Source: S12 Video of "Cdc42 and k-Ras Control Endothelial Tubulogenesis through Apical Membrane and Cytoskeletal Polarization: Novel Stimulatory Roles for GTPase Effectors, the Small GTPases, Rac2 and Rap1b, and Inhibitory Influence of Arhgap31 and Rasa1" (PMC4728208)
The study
The authors grow human umbilical vein endothelial cells inside 3D collagen type I gels and use siRNA to test whether individual small GTPases, their effectors and their inactivating proteins (GAPs) matter for the building of tubes with an internal space (lumen).

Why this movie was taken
It is one of a series of time-lapse films comparing control cells with siRNA-treated cells. Here the cells were transfected with siRNA against the small GTPase Rac2, suspended singly in collagen and cultured in serum-free medium with a defined mix of growth factors (including SCF, IL-3, SDF-1α and FGF-2). Single panel, greyscale transmitted light, 20X objective, no fluorescent marker. Filmed over 72 h; the frame interval is not given. Played at 7.7 frames/s. No clock, scale bar or label in the frames; the treatment is taken from the caption and file order. Cells above or below the focal plane look blurred.

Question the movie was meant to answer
How do endothelial cells treated with Rac2 siRNA behave in a 3D collagen gel over 72 h, in shape, movement, contact with each other and any structures they build?

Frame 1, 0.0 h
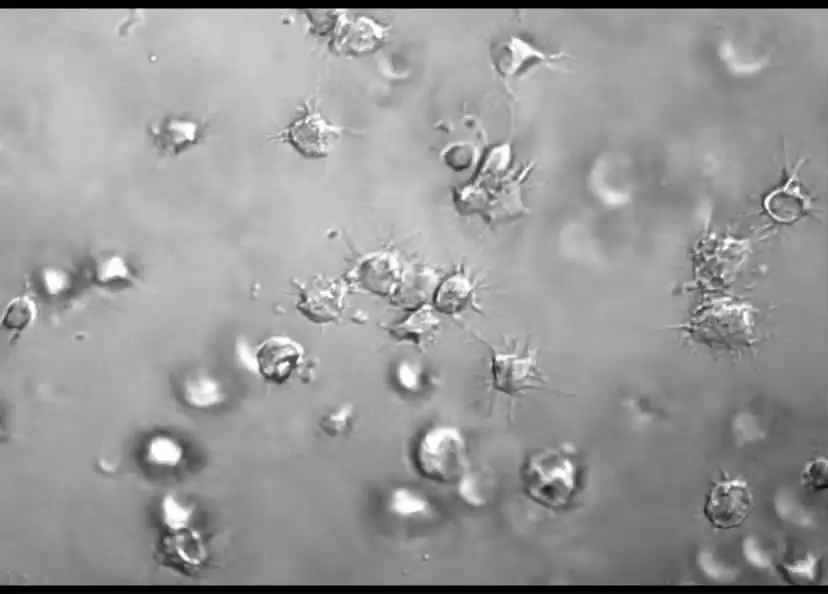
Human endothelial cells sit singly or in small groups in a collagen I gel, where they must build vessels from scratch. In this type of culture, cells are known to grip collagen through α2β1 integrin and cut paths through it with membrane-type metalloproteinase MT1-MMP. They also fuse pinocytic vacuoles into lumens and join neighbours into multicellular tubes, driven by the added factors. Cdc42 and Rac GTPases direct the actin, vesicle traffic and polarity behind these steps. The siRNA targets Rac2, best known from blood cells, so the film asks whether endothelial cells need it alongside the related Rac1; how much protein was lost cannot be seen here.

The cells are at an early, pre-tube stage. Most bodies are still round or compact, but many in-focus cells already send thin spikes into the matrix on several sides, so they have attached and can still build protrusions. A few, such as the tapered cell near the top, show a dominant direction. Several cells touch in clusters, perhaps just from chance seeding. One cell at the right has a clear, ring-bounded interior that could be an early vacuole, but no connected lumen is visible. Small fragments beside some cells may be blebs or remains of dying cells.

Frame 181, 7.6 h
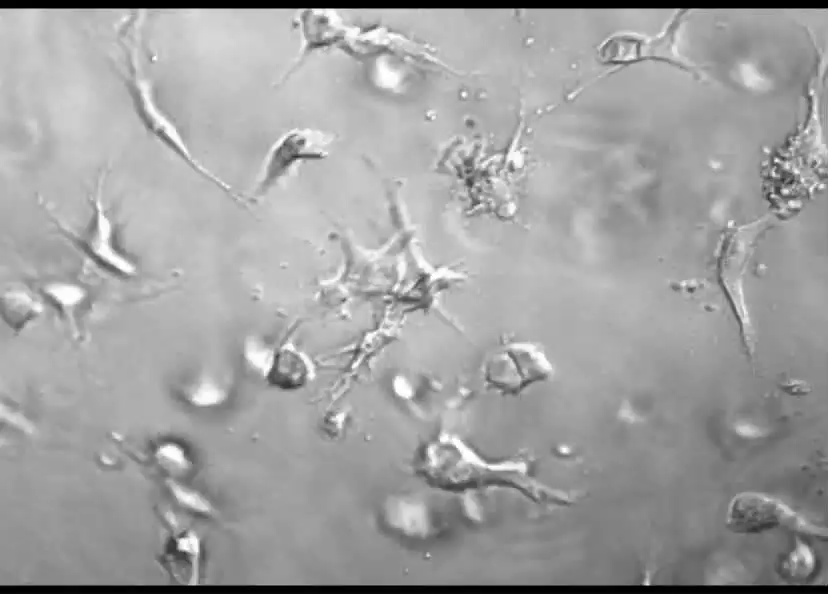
The cells have switched from probing in all directions to polarised invasion: many short spikes give way to one or two long processes. Bodies stretch into spindles, most strikingly at the upper left. Rac2-siRNA cells therefore still extend and pull through collagen, perhaps because Rac1 and Cdc42 suffice or because some Rac2 remains.

Contacts form but do not all last. By 6.3 h the central cluster reaches both the clump above it and a rounded cell below. By 7.6 h the upper link is gone, and that clump has become a mass of blebs and granules, as has a cell at the right edge that was elongated 1.3 h earlier. This abrupt change suggests apoptosis, whether or not the siRNA contributes. Right of the central cluster, a bipolar cell has rounded into two halves with a sharp boundary, probably a division.

The upper-right cell contains clear, vacuole-like compartments, but no shared lumen is visible.

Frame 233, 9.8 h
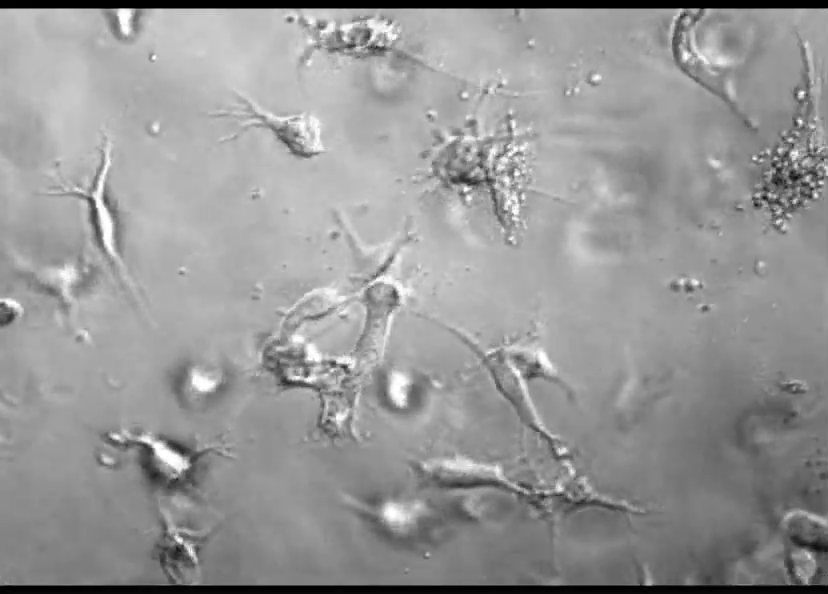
The cells are now adding neighbours by dividing and by reaching for each other, and the first chain is forming. The two-halved cell right of the central cluster was indeed dividing: by 8.3 h both daughters have regrown spikes, and by 9.8 h one stretches between the lower cell and the cluster. A cluster cell then rounds into a sphere at 9.1 h, is two cells at 9.4 h, and its progeny lie elongated against the cluster again by 9.8 h. Rac2-siRNA cells can thus complete mitosis and quickly regrip collagen.

The lower cell, before it joins the chain, shows a clear, rim-bounded compartment at 8.2 h that is lost by about 9.5 h as the cell stretches. It could be a large vacuole that fails to persist, or only a thin, spread part of the cell.

Contacts are still being traded. The cluster reconnects with the blebbing clump above, then a cell pulls away by 9.1 h and joins that clump. At the right edge, the dying cell breaks further into beads, supporting apoptosis; the spindle below it disappears, through death or movement.

The cluster's smooth-sided column could be an early tube or simply a stretched cell; the gap beside it is matrix between cells, not a proven lumen.

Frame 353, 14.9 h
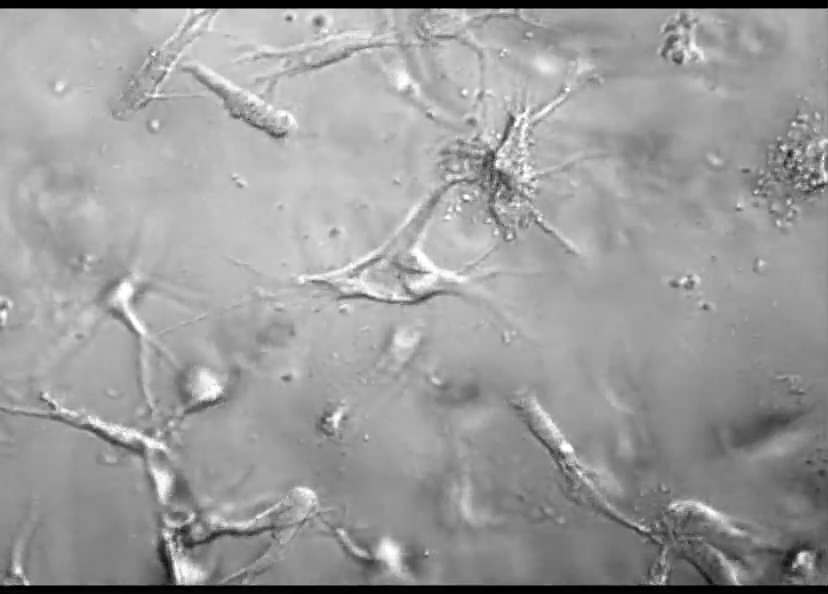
The cells are rearranging by migration, breaking one group and building others. Between 10.6 and 12.3 h the central cluster splits: its upper part stays behind and spreads long processes, a side cell withdraws toward the rounded cell on its left, and the column cell crawls downward behind a branching tip. By 14.0 h that cell has reached the lower-left group. It crawls over a small granular body that has lain in that spot since 0 h and leaves it behind unmoved, so the body is an inert cell or fragment. The smooth column noted earlier was therefore a stretched, motile cell rather than a tube.

At upper left a cell lets go of its spindle-shaped neighbour at 12.3 h, rounds up, and is two cells at 13.1 h. Within about half an hour the nearer daughter stretches back and touches the same neighbour. A third division thus completes, and contact resumes along its old line.

The lower-left cells become a branched cord that also contacts the cells above by 14.9 h, while the lower-right chain persists. Rac2-siRNA cells can thus steer, pull, divide and join in collagen, though which GTPases drive this is not visible.

The blebbing clump grows long new processes and relinks to the central cells, so it contains living cells, not only apoptotic ones; the right-edge beads stay inert. A small ring in the cord could be a vacuole, but no continuous lumen is evident.

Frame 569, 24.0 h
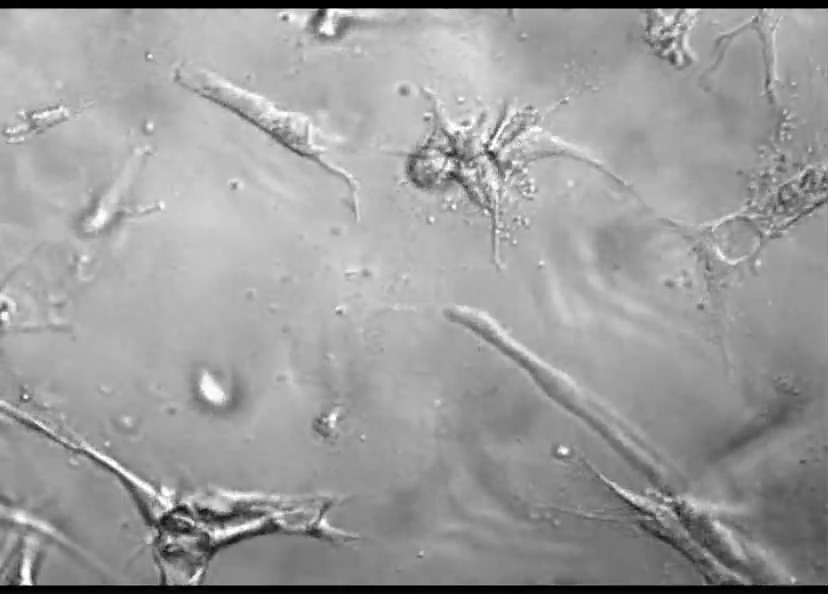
The cells are consolidating small groups into longer multicellular cords, though many links are still temporary. After 14.9 h the central cells let go of the blebbing clump, stretch into an arch and meet the lower-right chain by 17.9 h. Together they form a strand that at times reaches toward the rounded cell on the left. By 24.0 h that far end has withdrawn, leaving a thick, smooth, blunt-ended cord. Its even outline could mean a lumen is opening, but a solid cord of elongated cells would look the same.

A cell beside the clump comes into focus from about 20 h and stretches down until it crosses the arch at 21.9–23.3 h. It does not join: by 24.0 h it has drawn back into the clump, which gathers into a rounder mass. Meeting another cell is therefore not enough to make a lasting link.

At lower left, the stalked cell folds into the cord and a neighbour joins by 21.0 h; the group then contracts into a compact hub, probably by actomyosin pulling.

The clump swaps a link to the upper-right cell for one to the right edge. Living, spiky cells now occupy the bead field there, so it is not wholly inert as I said. One clear, ring-bounded compartment opens there from about 23.6 h, probably a large vacuole or early lumen.

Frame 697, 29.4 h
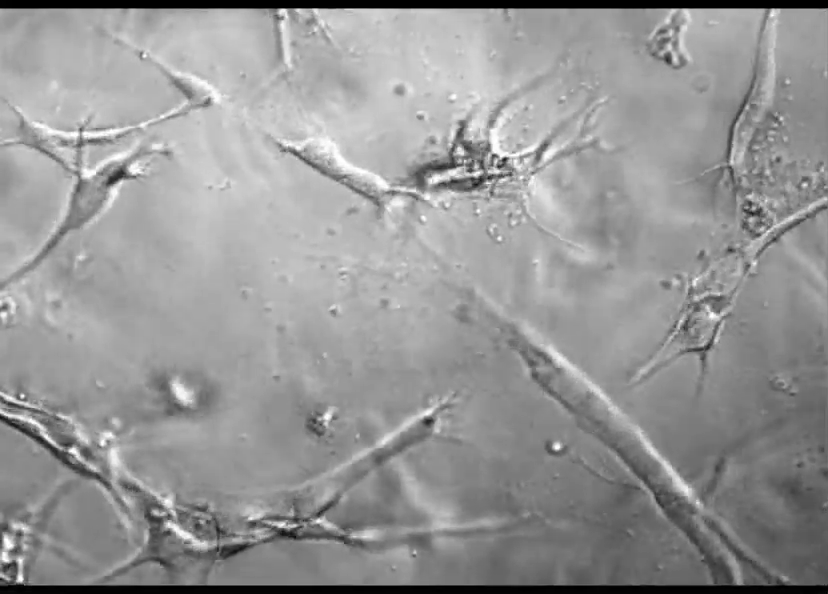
The cells are now extending and bridging their cords into a network, while links at its edges still break. The lower-left hub stops contracting and sprouts: by 26.7 h it sends out two long arms, and by 29.4 h the upper one ends in a spiky tip like an invading sprout. Its thin stalk thickens into a strand, probably as cells join or crawl along it, and gains a branch to cells below.

The lower-right cord absorbs the neighbouring spindle, regrows its withdrawn end toward the upper cells and widens between smooth, parallel edges. This makes an opening lumen more plausible, though layered solid cells remain possible.

The upper-left spindle retracts into a granular ball by 25.8 h, then by 27.6 h stretches between the clump and cells on the left; only the clump contact clearly remains at 29.4 h. No division is visible.

The right-edge ring loses its round outline by 24.3 h and is gone by 24.6 h, before its cell elongates. It lasted only about an hour, so it was a compartment that opened and collapsed, as an unstable vacuole or early lumen would, rather than an established lumen.

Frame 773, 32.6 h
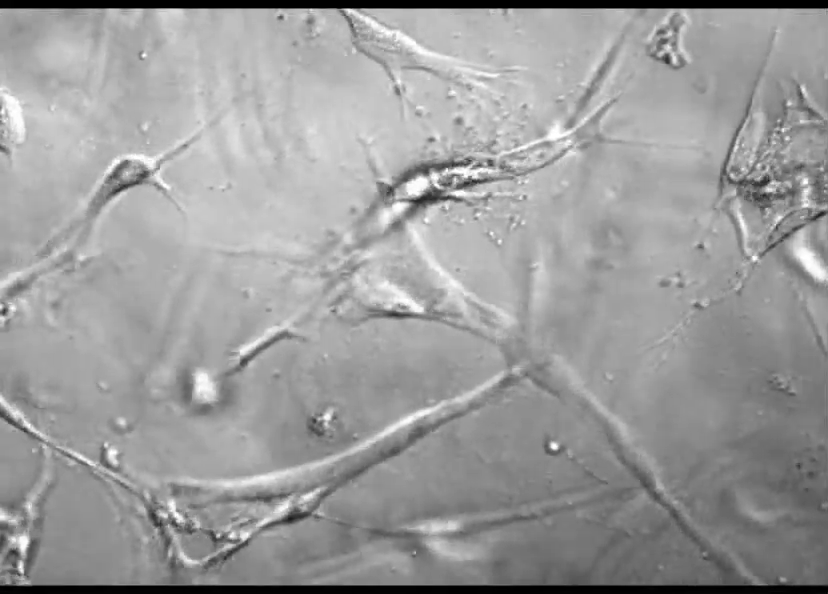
The separate cords are now joining into a branched network through sprout-to-cord contact. The lower-left sprout keeps its spiky, invading tip until 31.0 h, then sends a thin process to the lower-right cord at about 31.6 h. By 32.6 h it meets the cord as a smooth strand, forming a junction; whether true cell-cell adhesions have formed cannot be seen. At the same time the cord's upper end fans out, probably by Rac1- or Cdc42-type protrusion, and reaches the clump by about 31.6 h. A further process from this area advances almost to the rounded cell on the left.

As the cord stretches between these anchors it narrows, which weakens my earlier suggestion of an opening lumen: a width that easily lost fits solid, motile cells better.

The upper-left chain connects at 30.5 h but has snapped by 31.0 h, and both sides recoil, as expected under contractile tension. The right-edge cell withdraws its lower end, leaving thin retraction fibres, and packs against its upper neighbour.

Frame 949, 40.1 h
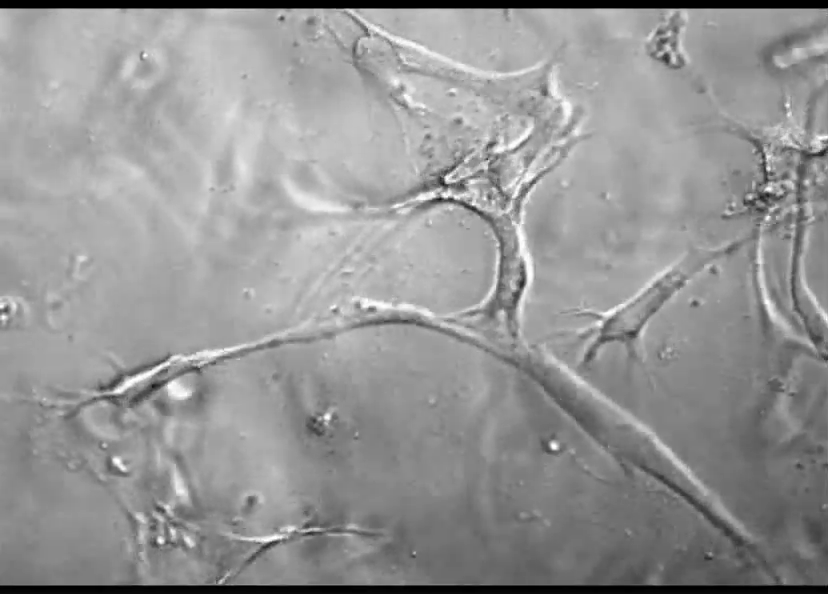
The cells are remodelling the network by exchanging old connections for new ones. The lower-left strand thins from 35.1 h as its hub breaks up, detaches from the cord between 37.6 and 38.8 h, and recoils to a small spindle. The junction noted at 32.6 h was therefore temporary, probably too weakly adhesive to hold against contractile pull.

Meanwhile the clump, now linked to the upper cell, grows a sprout from about 35 h. Its spiky tip advances through the gel and meets the cord by 40.1 h, as the cord's older link to the clump lets go and its sheet-like web retracts. Faint parallel lines remain along the old route: perhaps retraction fibres, strained collagen, or an empty tunnel of the kind MT1-MMP is known to cut.

The cord's left arm passes the rounded cell, while the right-edge group sends out another sprout that stops short of the junction. Rac2-siRNA cells still invade and branch actively. The lower-right cord widens again, but no lumen boundary is clear.

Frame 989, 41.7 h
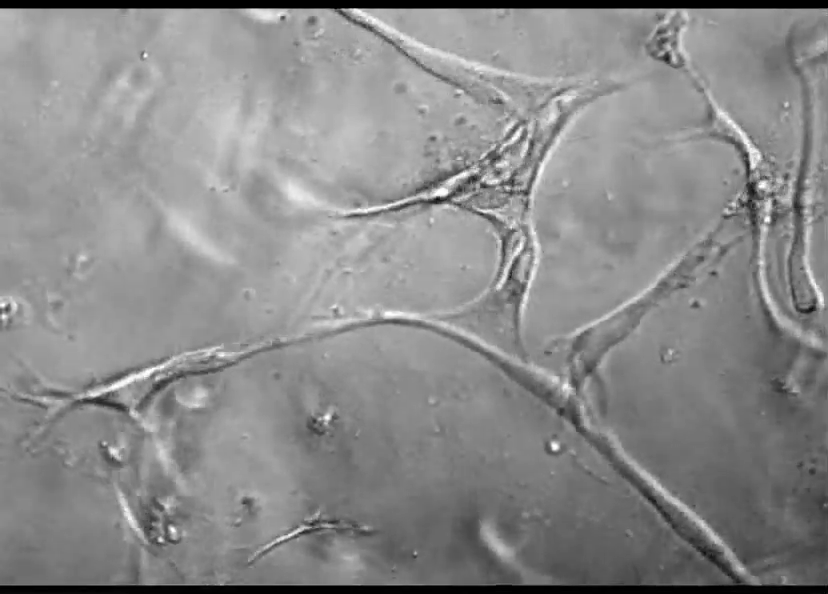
The network is gaining a second junction. The right-edge sprout, which stopped short of the cord at 40.1 h, replaces its fan of probing spikes with a few processes aimed at the cord. It touches the cord at about 41.5 h and broadens against it by 41.7 h, enclosing a patch of matrix between right-edge group, clump and cord. Rac2-siRNA cells can therefore still find and contact neighbours; whether stable junctions follow is not yet visible.

In the lower-right cord, the wide segment slides away from the clump's junction toward the far end, leaving a thin strand behind. This suggests a cell body crawling along the cord, so the widening I noted at 40.1 h probably was not a lumen, although fluid shifting inside a closed space is possible.

The upper cell reels in its trailing web, and the clump's separate right-hand processes merge into one smooth, concave edge, as expected under contractile tension. A clear slit within the clump narrows again by 41.7 h, so it looks like a gap between cells, not a stable lumen.

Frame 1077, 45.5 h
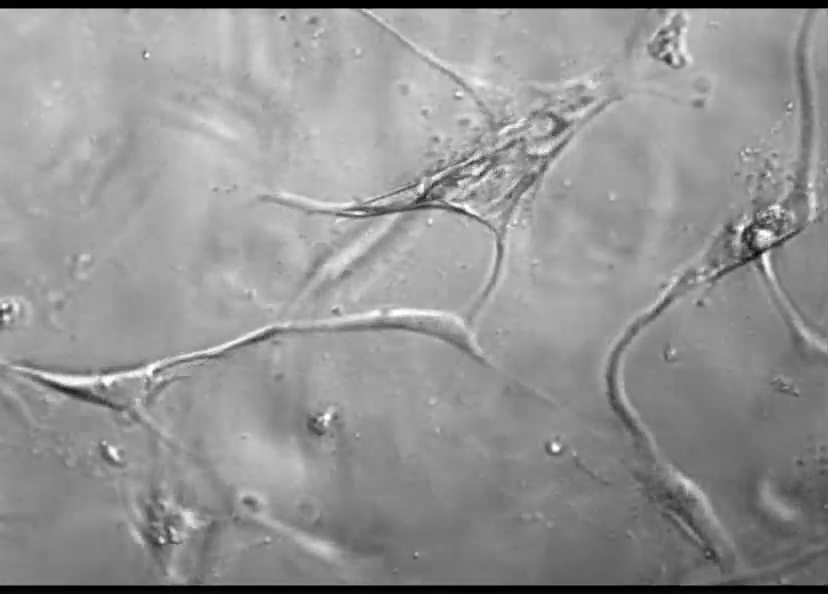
The cells are swapping partners again: the network breaks at its oldest cord while the newest junction holds. The clump's link to the cord thins and lets go by 43.0 h, then regrows from the same stump and touches the cord again by 44.8 h. Meanwhile a thick cell body in the lower cord moves away from the junction and the left arm pulls back, leaving a fine trailing thread by 45.5 h. The lower segment now runs smoothly into the right-edge sprout, so that contact bears load, though adhesion proteins are not visible.

From 44.2 h the clump also sends a slightly out-of-focus process down the faint parallel lines of its abandoned route, reaching the cord's level by 45.5 h. Reuse of the path favours an MT1-MMP-type tunnel, although aligned collagen or retraction fibres could guide it too.

At the right edge, a cell releases its upper hold and rounds into a granular, refractile ball among debris, perhaps dying or simply contracted. No continuous lumen is evident.

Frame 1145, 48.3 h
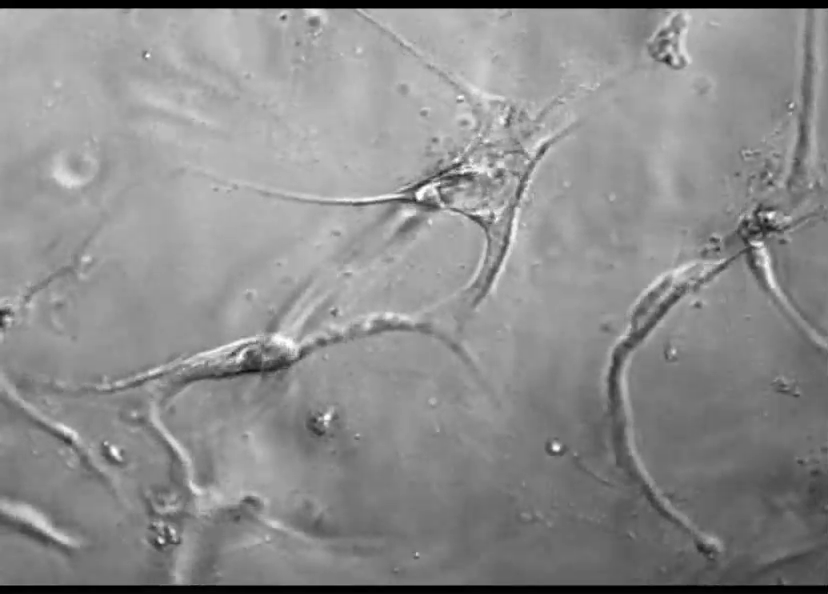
The left-hand cord is gathering into a new branch hub while the lower right-hand cord loses its far anchor. As the smooth body near the cord's old junction thins, the cord separates into two strands by 46.4 h, so this stretch was probably overlapping cells or processes rather than a tube. The clump's process meets them along the abandoned route by about 46.9 h, and a thick, granular cell body occupies that contact by 47.4 h. It may have crawled in or rounded up under contractile tension. The oval inside it could be a nucleus or a vacuole.

The cord's lower branch thickens into a strand reaching the lower-left cells by 46.9 h, as its far left end thins. The clump sends a longer probe leftward, but its regrown stem no longer clearly joins the cord by 48.3 h.

The fine thread between the two cords disappears. The lower-right end recoils to a blunt knob while a cell body stretches along its upper part. Rac2-siRNA cells keep rewiring without evident lumens.

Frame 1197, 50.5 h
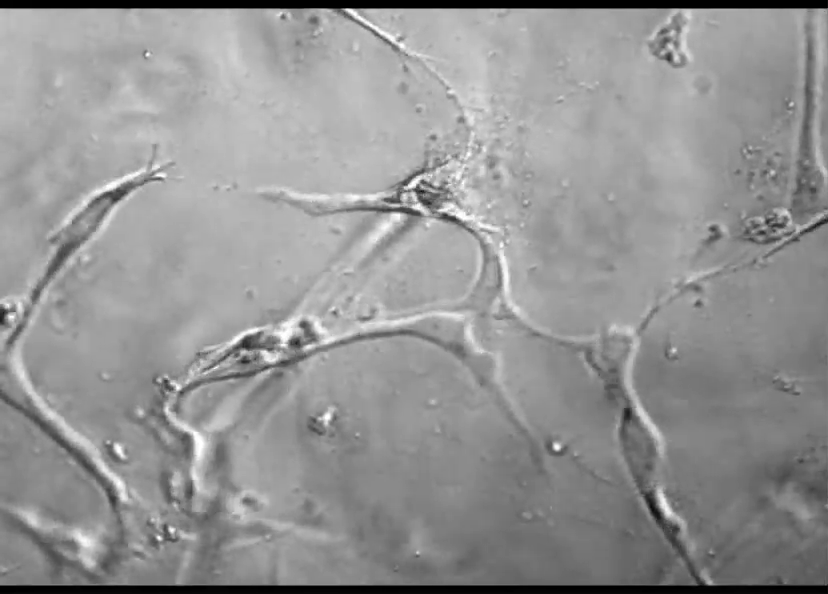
The cells are rebuilding the bridge between the two cords while shedding unused links. The clump lets go of its right-hand neighbours by 49.1 h and contracts, leaving granular remnants where it had spread. Its stem rejoins the left-hand cord, so the break at 48.3 h was brief. From 49.4 h this junction sends a sprout rightward as the lower-right cord's upper end reaches toward it. They meet by 49.8 h, and the contact is still a smooth strand at 50.5 h. That cord's blunt end also regrows beyond the field as a thick cell body shifts along it.

The left-hand cord withdraws its far tip by 49.1 h. Its granular body becomes lumpy beside a smooth strand, probably from contraction or vacuoles, though early death is possible.

At the left, a sprout thickens behind a spiky tip, probably as a cell body moves in, and nearly meets the clump's leftward probe at 49.4 h before the probe shortens. Rac2-siRNA cells still invade and reconnect; no continuous lumen is clear.

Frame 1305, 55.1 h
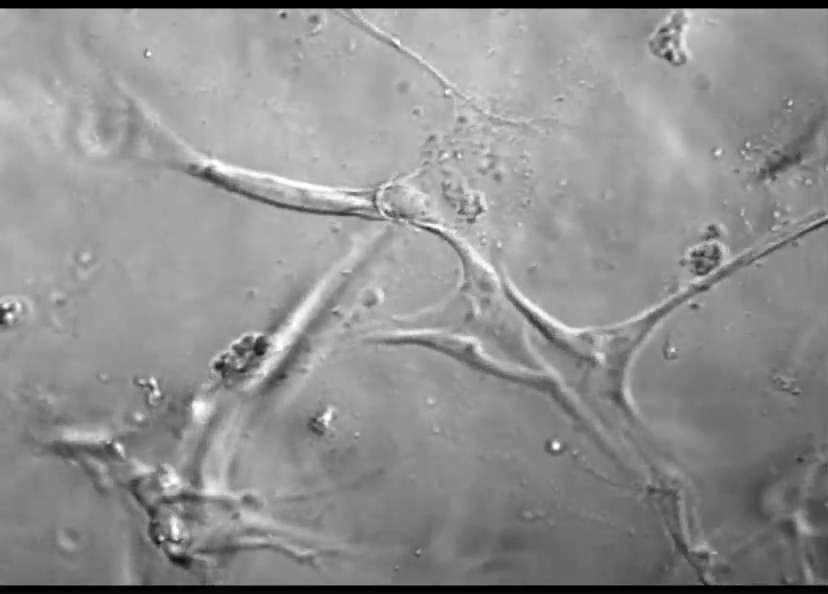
The cells are merging the two cords into one broad junction while the lower-left branches collapse. The bridge breaks by 52.1 h but re-forms by 52.8 h. The right-edge sprout thickens into it, and the left-hand cord's lower branch joins. By 55.1 h their contacts form a web with smooth, concave edges, as expected under shared tension; whether stable cell-cell adhesions hold it is unseen.

The left sprout's fine tip reaches the end of the clump's leftward arm at about 52.5 h, then snaps back. Within some 8 minutes it is a blunt, swollen end with only a faint thread left along its path. It goes on shortening into a lower-left cluster, as a cell pulled taut would after losing its front hold. The clump's arm thickens over the same hours, probably from cells moving along it.

The left-hand cord withdraws rightward, leaving its granular body behind as an isolated beaded mass, which strengthens the case for death. Between 52.4 and 53.3 h the clump also sheds a small beaded ball, probably a dying cell or fragment, while its living arms stay extended. The parallel lines persist, favouring a matrix tunnel.

The clump's arm is now wide and smooth beside a ring-bounded oval, possibly a vacuole, early lumen or rounded cell; no continuous lumen is proven.

